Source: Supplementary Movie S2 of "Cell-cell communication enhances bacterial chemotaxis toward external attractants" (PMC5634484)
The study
The authors load motile E. coli into PDMS microchambers, then pump fresh medium with a chemoattractant through a main channel so that a gradient forms inside, and follow the cell population. They compare strains, attractants and cell densities.

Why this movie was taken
It is the basic case, wild-type RP437 cells with aspartate. All cells express YFP (white on black). One chamber, 1 mm by 1 mm and about 10 µm deep, with micropillars, joins the main channel only by a 5 µm wide inlet at the upper left; a nook is at the lower right. The chamber was pre-filled with M9-G medium with 10 µM aspartate; M9-G with 200 µM aspartate is then pumped through the main channel at 5 µL/min. Widefield fluorescence, about 26 °C, stated rate 2 frames/min. The first frame has no clock; the bright band at its top is probably the main channel holding the loading suspension. The last frame reads 00:22:30, probably h:min:s. No scale bar.

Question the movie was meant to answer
How do the number and distribution of cells in the chamber behave over time once aspartate flows in the main channel?

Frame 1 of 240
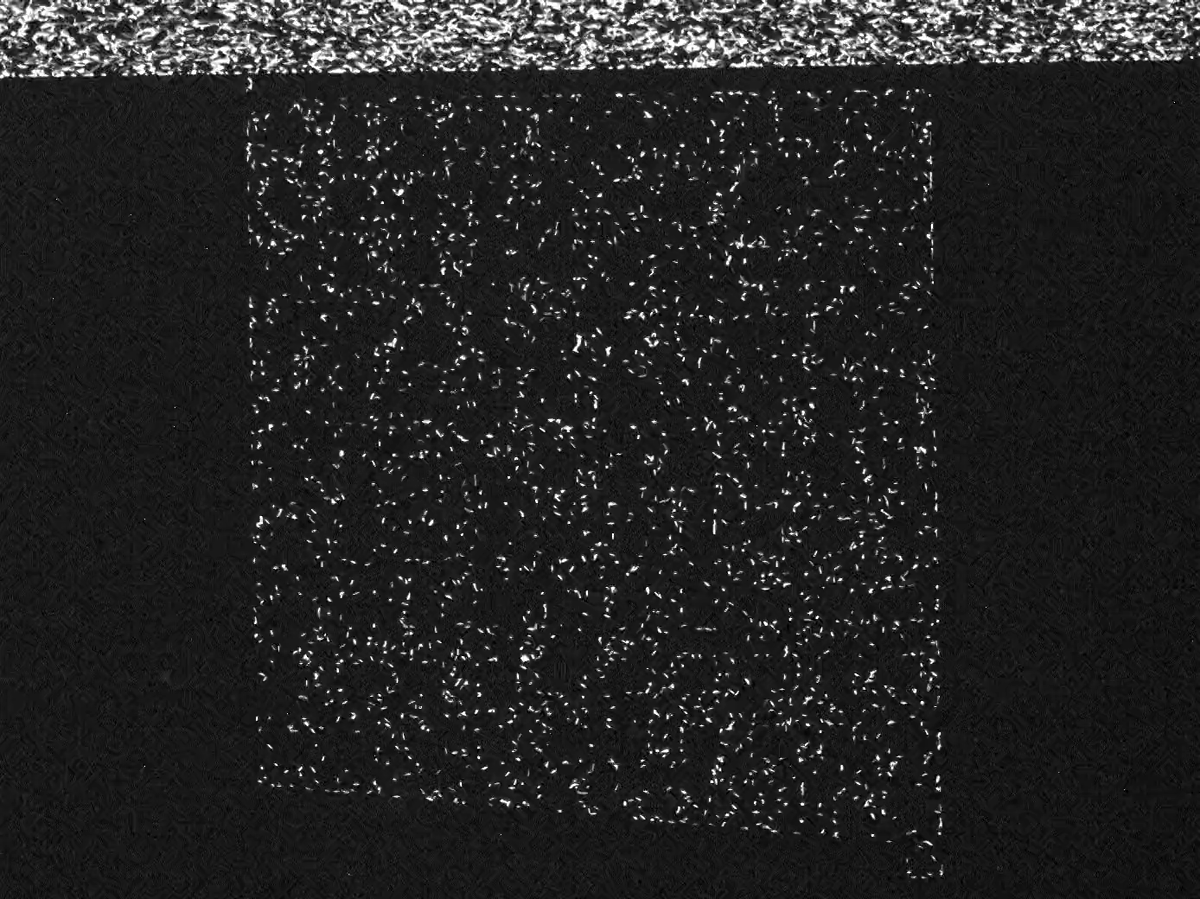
Each bright rod is a wild-type E. coli cell, visible through its YFP, and together the cells form a population that should be searching by run and tumble. From other work, aspartate binding to the Tar receptor clusters lowers CheA kinase activity and so CheY-P. The flagellar motors then turn counterclockwise for longer, and runs up the gradient lengthen. CheR and CheB methylation resets the receptors within seconds to minutes, so cells compare concentrations over time rather than read an absolute level. The experiment will present 200 µM aspartate through one 5 µm inlet to cells bathed in 10 µM, asking whether this bias can gather them at the inlet and draw them out. Cells can also take up aspartate, so they may reshape the gradient.

For now the population looks unbiased: well over a thousand cells are scattered through the whole chamber and into the far nook, with no crowd at the inlet. Cells line the walls, as swimmers commonly do near surfaces, and probably ring some micropillars. The main channel is packed with cells, presumably the loading suspension, so the aspartate medium has probably not yet replaced it. This is the baseline; a single frame cannot show which cells are motile.

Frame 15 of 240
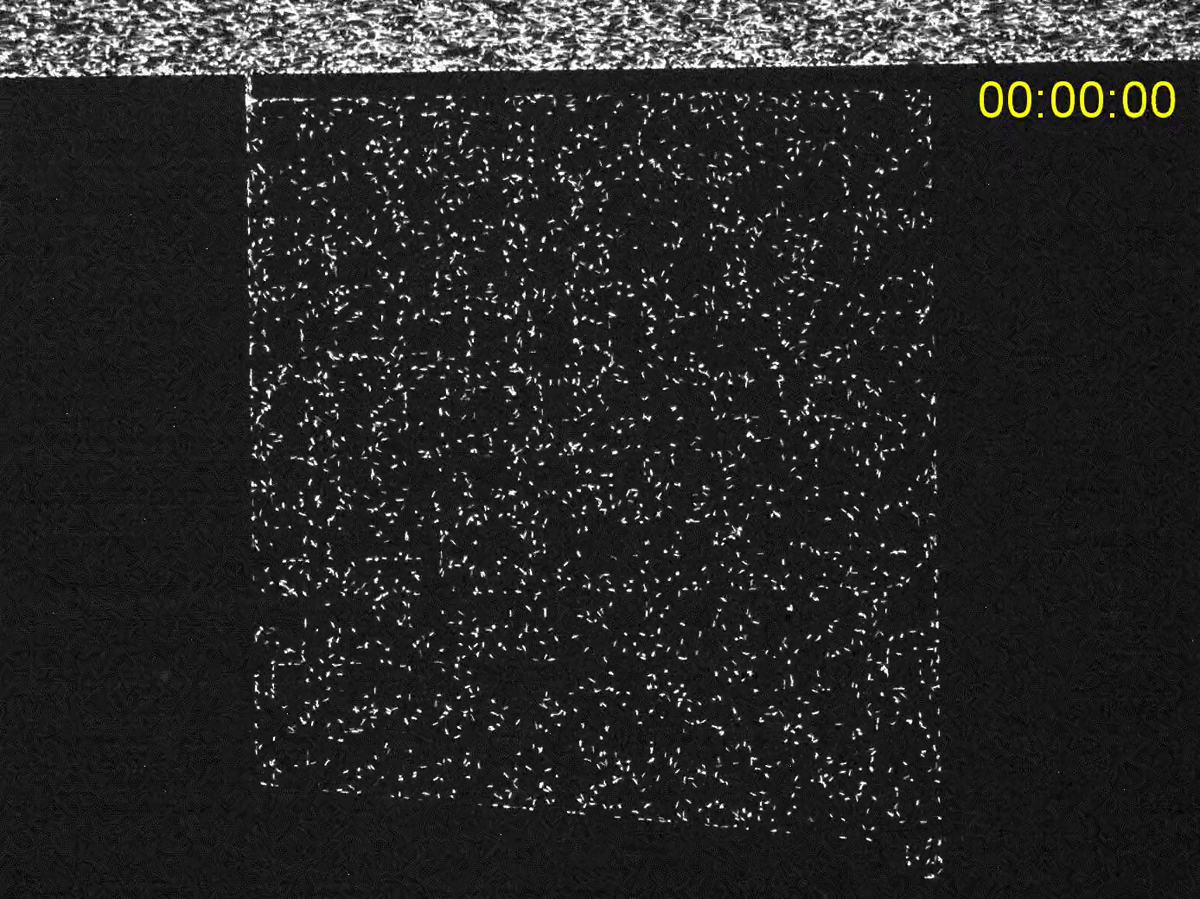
The population is still loading: cells keep entering from the crowded channel, with the clock only now reading zero, so the earlier frames probably serve as a pre-stimulus period rather than a fixed baseline. Numbers in the chamber climb from roughly 2,100 to 2,300, and cells stand in the inlet passage in nearly every frame. The scatter rearranges almost completely from frame to frame, so most cells are swimming. Cells remain spread through the whole chamber and the nook, and most of the gain, about a quarter more cells, lies in the quadrant nearest the inlet. The 10 µM aspartate inside may have helped, but random swimming down a steep cell-density difference could do the same.

A small, tight cluster now sits at the inlet and fills the passage, with cells strung along the adjoining walls. This could be a burst of entry, wall-guided swimming or the first attraction. The channel is still packed with separately resolved cells, no more streaked along its length than in the first frame, so strong flow is not yet evident and 200 µM aspartate need not have arrived. Chemotactic exit cannot yet be claimed.

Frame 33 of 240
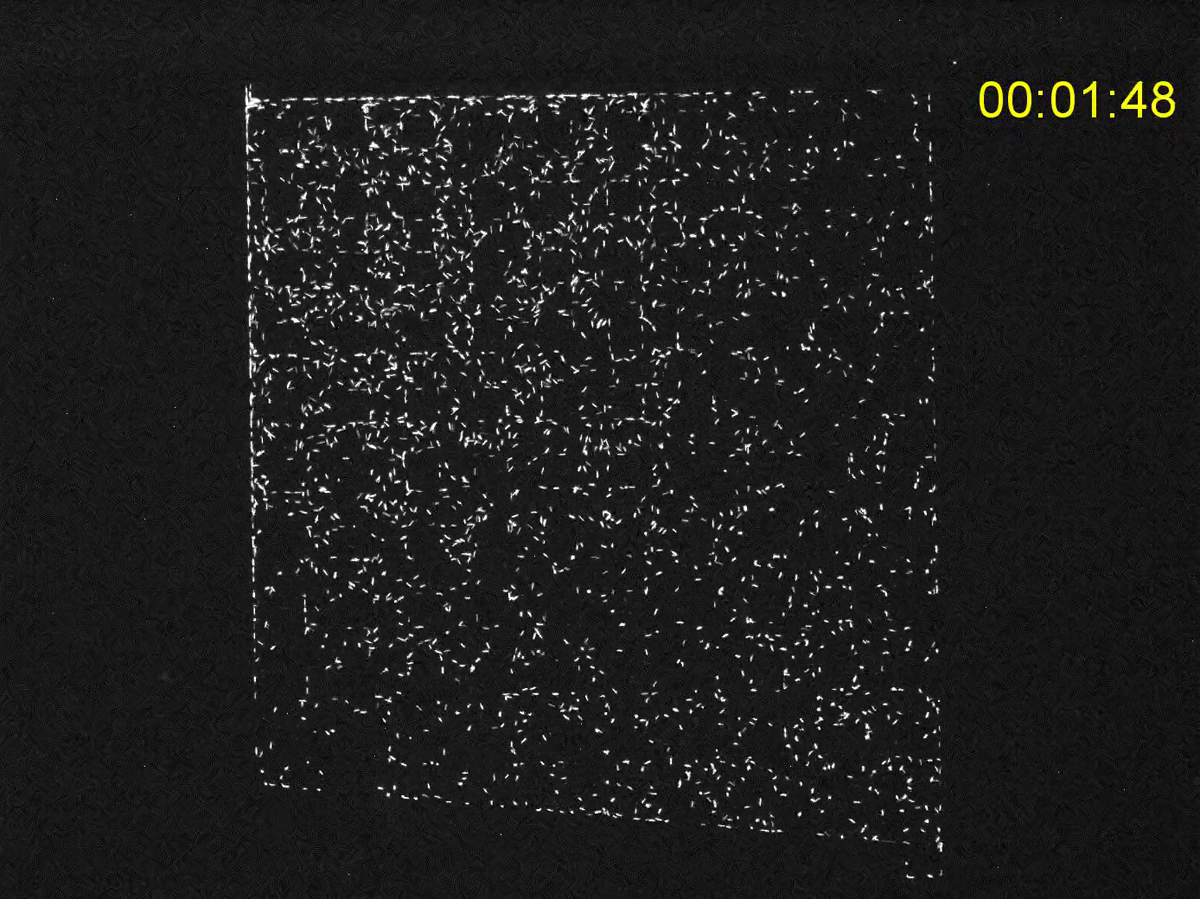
The population is now climbing the gradient: cells gather in the half of the chamber nearest the inlet and crowd along its two adjoining walls. The packed suspension was swept away within about 18 s and its residue cleared over the next minute, so fresh entry cannot explain this build-up, and cells already inside must be redistributing. The tight inlet cluster of time zero had dispersed by 18 s, so it was probably linked to loading rather than early attraction. The wall crowding appeared first, by about 0:54, and the wider shift followed, raising the inlet quadrant by roughly a quarter.

Thinning is clearest about 800-1,100 µm from the inlet, while the far corner by the nook remains populated. Aspartate should diffuse several hundred micrometres in this time, so those distant cells have probably met only a weak gradient so far. Near the inlet, Tar signalling is presumably suppressing tumbles. Rods there look longer, perhaps blurred by straighter or faster swimming. Exit may have begun as well: from 1:06 cells repeatedly line the inlet passage, and the chamber holds a few per cent fewer cells than at its peak near 0:42. No single departure is clear yet.

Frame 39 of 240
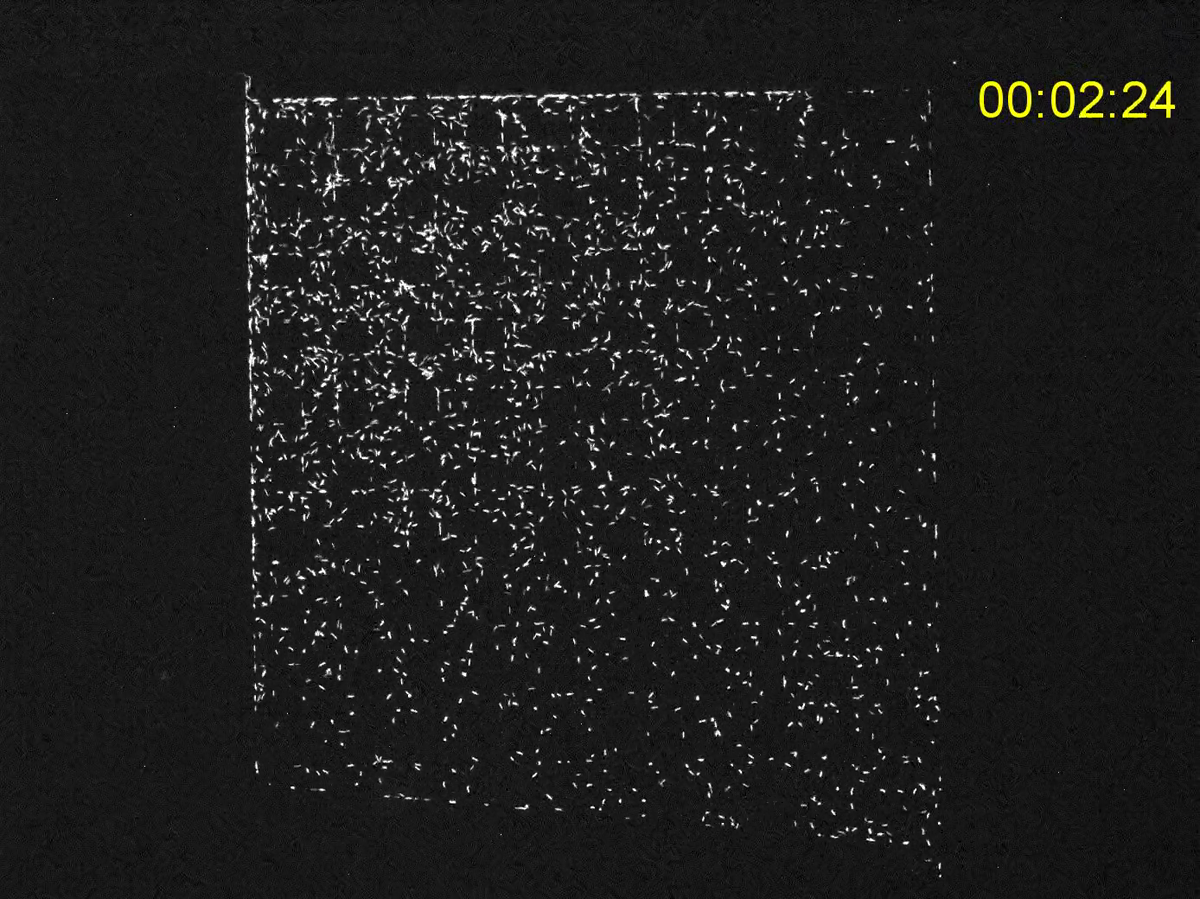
The population is still drifting up the aspartate gradient, and the responding zone has spread outward. Cells have become denser through the inlet quadrant and along the wall beside the main channel, while the chamber beyond has thinned further, now clearly including the quadrant by the nook, which loses about a quarter of its cells. It keeps a residual population, so the response there came later. The shift is gradual, as expected for a biased random walk: the median cell comes about 50 µm nearer the inlet in 36 s, roughly 1.4 µm/s, close to the 1.6 µm/s drift reported for E. coli in an aspartate gradient in narrow lanes (PMC13078776) and far below normal swimming speed.

Cells crowd over a broad area rather than packing into the inlet. Probably the gradient is steep only near the narrow opening, and adapted cells keep tumbling and dispersing. The short-lived clumps inside the quadrant are probably chance encounters. The system has also begun to lose cells: the passage is occupied throughout this interval, and at 2:18 and 2:24 a cell at its mouth trails a faint, bent streak to one side, as expected if channel flow is carrying it off. About 5% fewer cells remain than at 1:48.

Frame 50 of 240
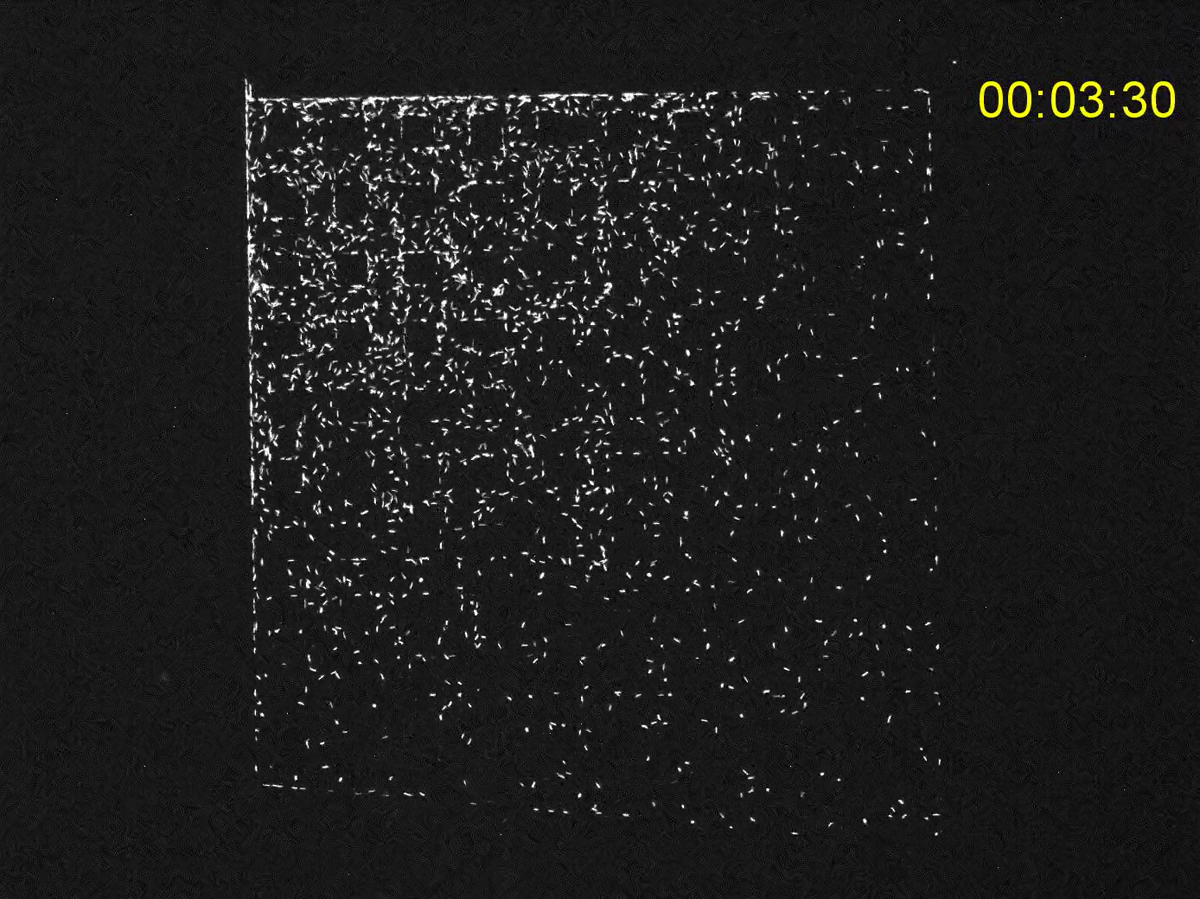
The far-corner cells have now joined the climb, so the gradient is biasing swimming across essentially the whole chamber. The quadrant beside the nook has lost about 40% of its cells in just over a minute, and the few seen in the nook up to 3:18 are absent at 3:30. The response there was therefore delayed, rather than those cells being mostly non-motile. Aspartate probably needed this time to diffuse across, and Tar can detect small fractional rises above 10 µM. Aspartate uptake by the cells may also be sharpening the gradient.

Cells are moving toward their own crowd, which unbiased swimming would oppose. Density is rising mainly along the two walls meeting at the inlet, where the bands of cells have become thicker and more continuous. Walls probably guide them: in other work, sidewalls strengthened E. coli drift toward aspartate (PMC13078776). The inlet quadrant's interior stays loosely filled by cells still tumbling. The chamber is meanwhile losing cells, about a tenth of its population since 2:24, far more than the inlet quadrant gains. Cells occupy the passage in almost every frame, and another streak leaves its mouth at 2:42, so gathering and exit are running together.

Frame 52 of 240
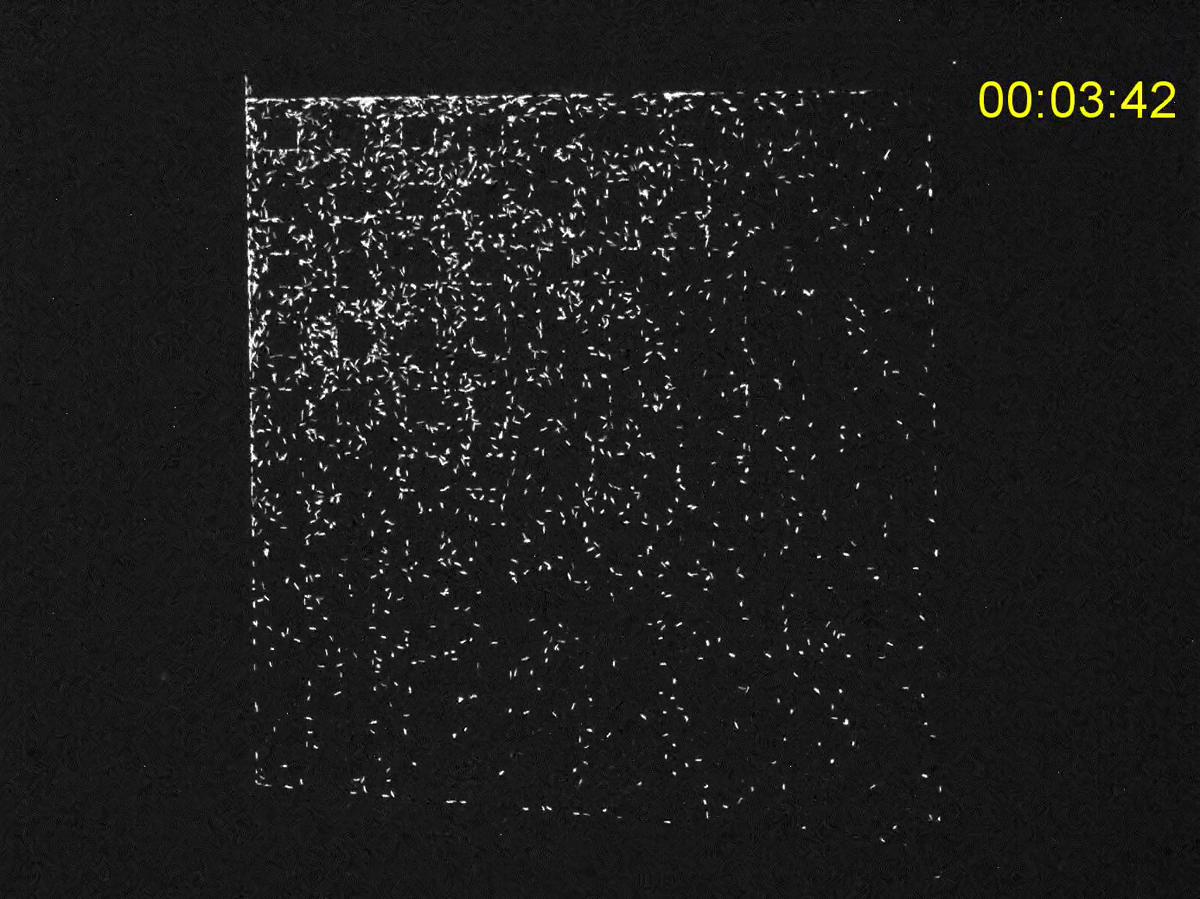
Over these 12 seconds the population holds its bias toward the inlet, with only a slight further shift. This fits slow chemotactic drift: at the 1-2 µm/s seen so far cells would advance only some 10-25 µm, while each swims many times that path in short runs broken by tumbles. Individual positions reshuffle throughout the crowd, so most cells remain motile within a persistent density gradient.

The inlet passage turns over faster. Cells lie in it at 3:30, almost none is visible there at 3:36, and cells line it again at 3:42. They are therefore not permanently lodged. The number in the chamber keeps falling, by a few per cent even in this short time, so at least some of those that vanished from the passage probably went into the channel rather than back.

Cells outline square, cell-free gaps, supporting the earlier guess that swimmers follow micropillar edges. The denser patch around one pillar at 3:42 is probably a transient encounter, not a new attractant source. At least one cell is again visible in the nook, so the earlier absence there did not mean lasting evacuation.

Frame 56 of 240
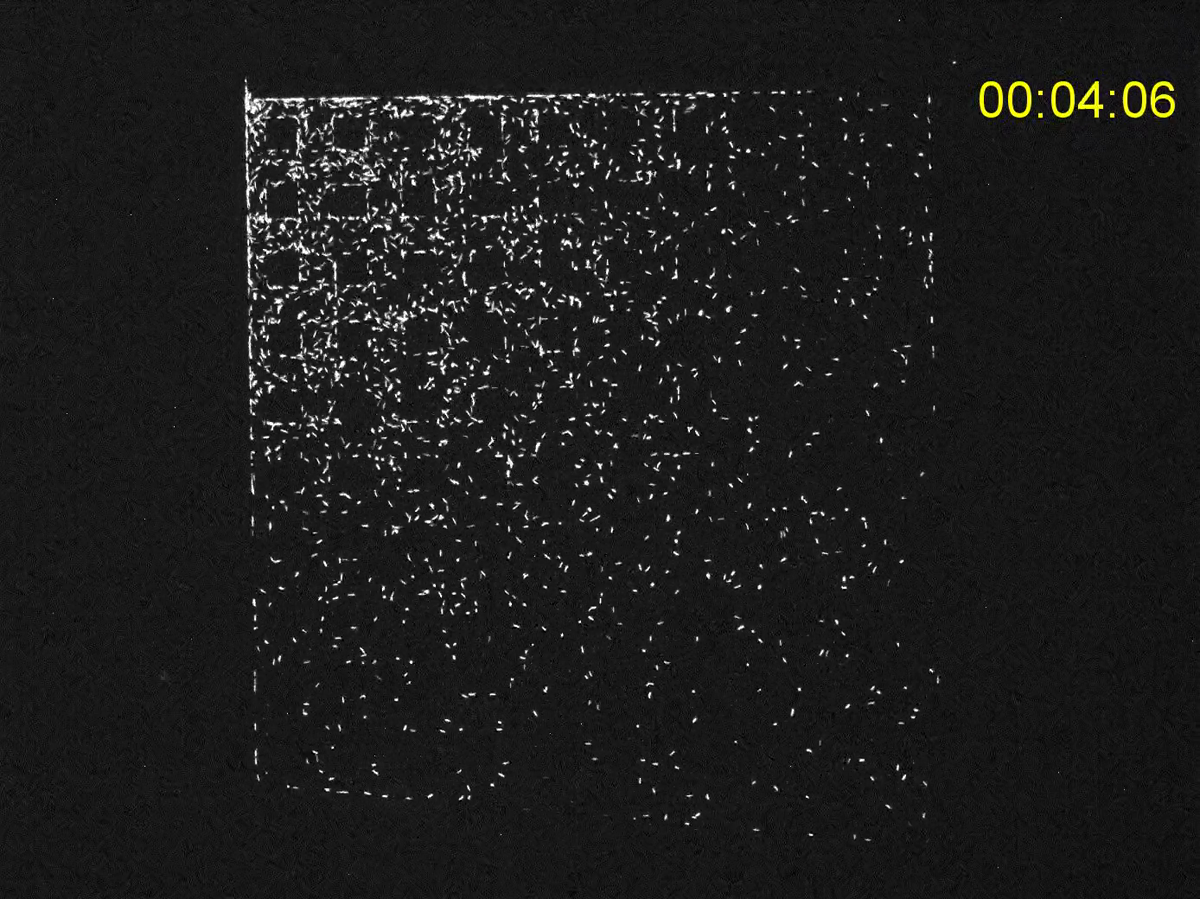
The population is now pressing closer to the aspartate source, tightening its earlier broad crowd. Over these 24 s cells become denser around the pillars nearest the inlet, and the bands on the two adjoining walls become thicker and more continuous toward their shared corner. Meanwhile the middle of the chamber and the outer part of the inlet quadrant thin modestly. The shift is still slow, about 1-2 µm/s for the median cell, or a few tens of micrometres here. Probably the gradient steepens toward the narrow opening, so Tar signalling biases runs most strongly there, while walls and pillar edges guide swimmers between tumbles. An attractant released by the crowded cells themselves could add to this pull; nothing in the frames separates the two.

The patch around one pillar at 3:42 had gone by 3:48, and a smaller clump at 3:54 also broke up, supporting chance encounters rather than a lasting local signal. By contrast, the corner crowd builds over successive frames. Exit continues alongside: cells occupy the passage in every frame, and the chamber loses another 5% or so of its cells, while the inlet quadrant has stopped gaining quickly and is near its maximum. A sparse population still swims in the far half.

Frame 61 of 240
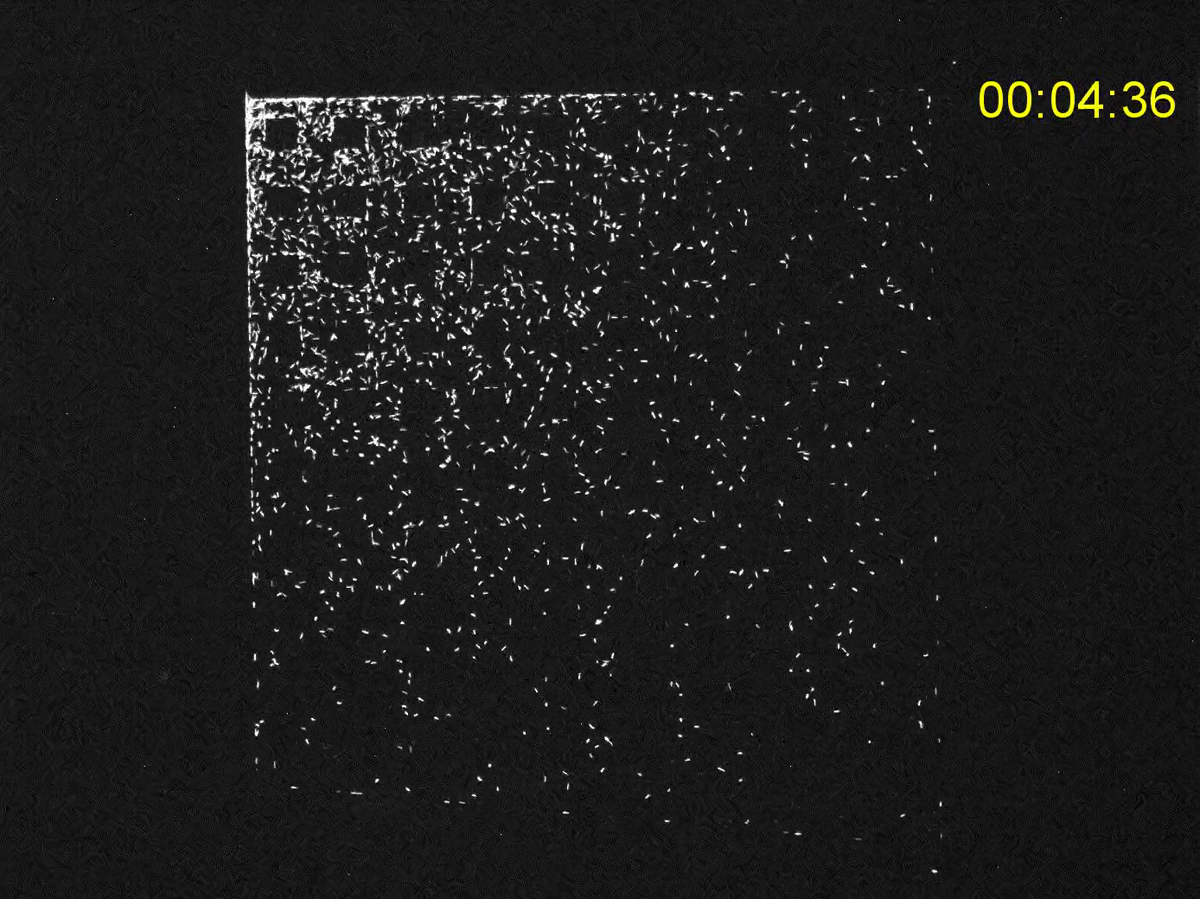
The population keeps drifting up the gradient, and its crowd is contracting toward the inlet corner. Over these 30 s cells pack more densely around the pillars nearest the inlet and thicken the bands on both adjoining walls close to it, while the opposite half thins further, including along its far wall. The shift is gradual and outlasts the frame-to-frame reshuffling, consistent with drift of about 1 µm/s. Density falls off smoothly from the corner rather than ending at a sharp edge, as expected when drift up the gradient works against the spreading caused by tumbles.

The narrow inlet probably restricts aspartate entry, so the chamber fills slowly. That would maintain a gradient for Tar to sense even as receptor methylation keeps adapting cells to rising background levels.

The inlet quadrant has stopped filling: arrivals from behind now only about match departures, while the chamber as a whole loses close to a tenth of its cells. Overlap in the corner is not the explanation, because total YFP signal falls too. Cells occupy the inlet passage through most of the interval, and none is evident there at 4:36, so it empties and refills quickly. An occasional cell still reaches the nook, so the bias remains statistical.

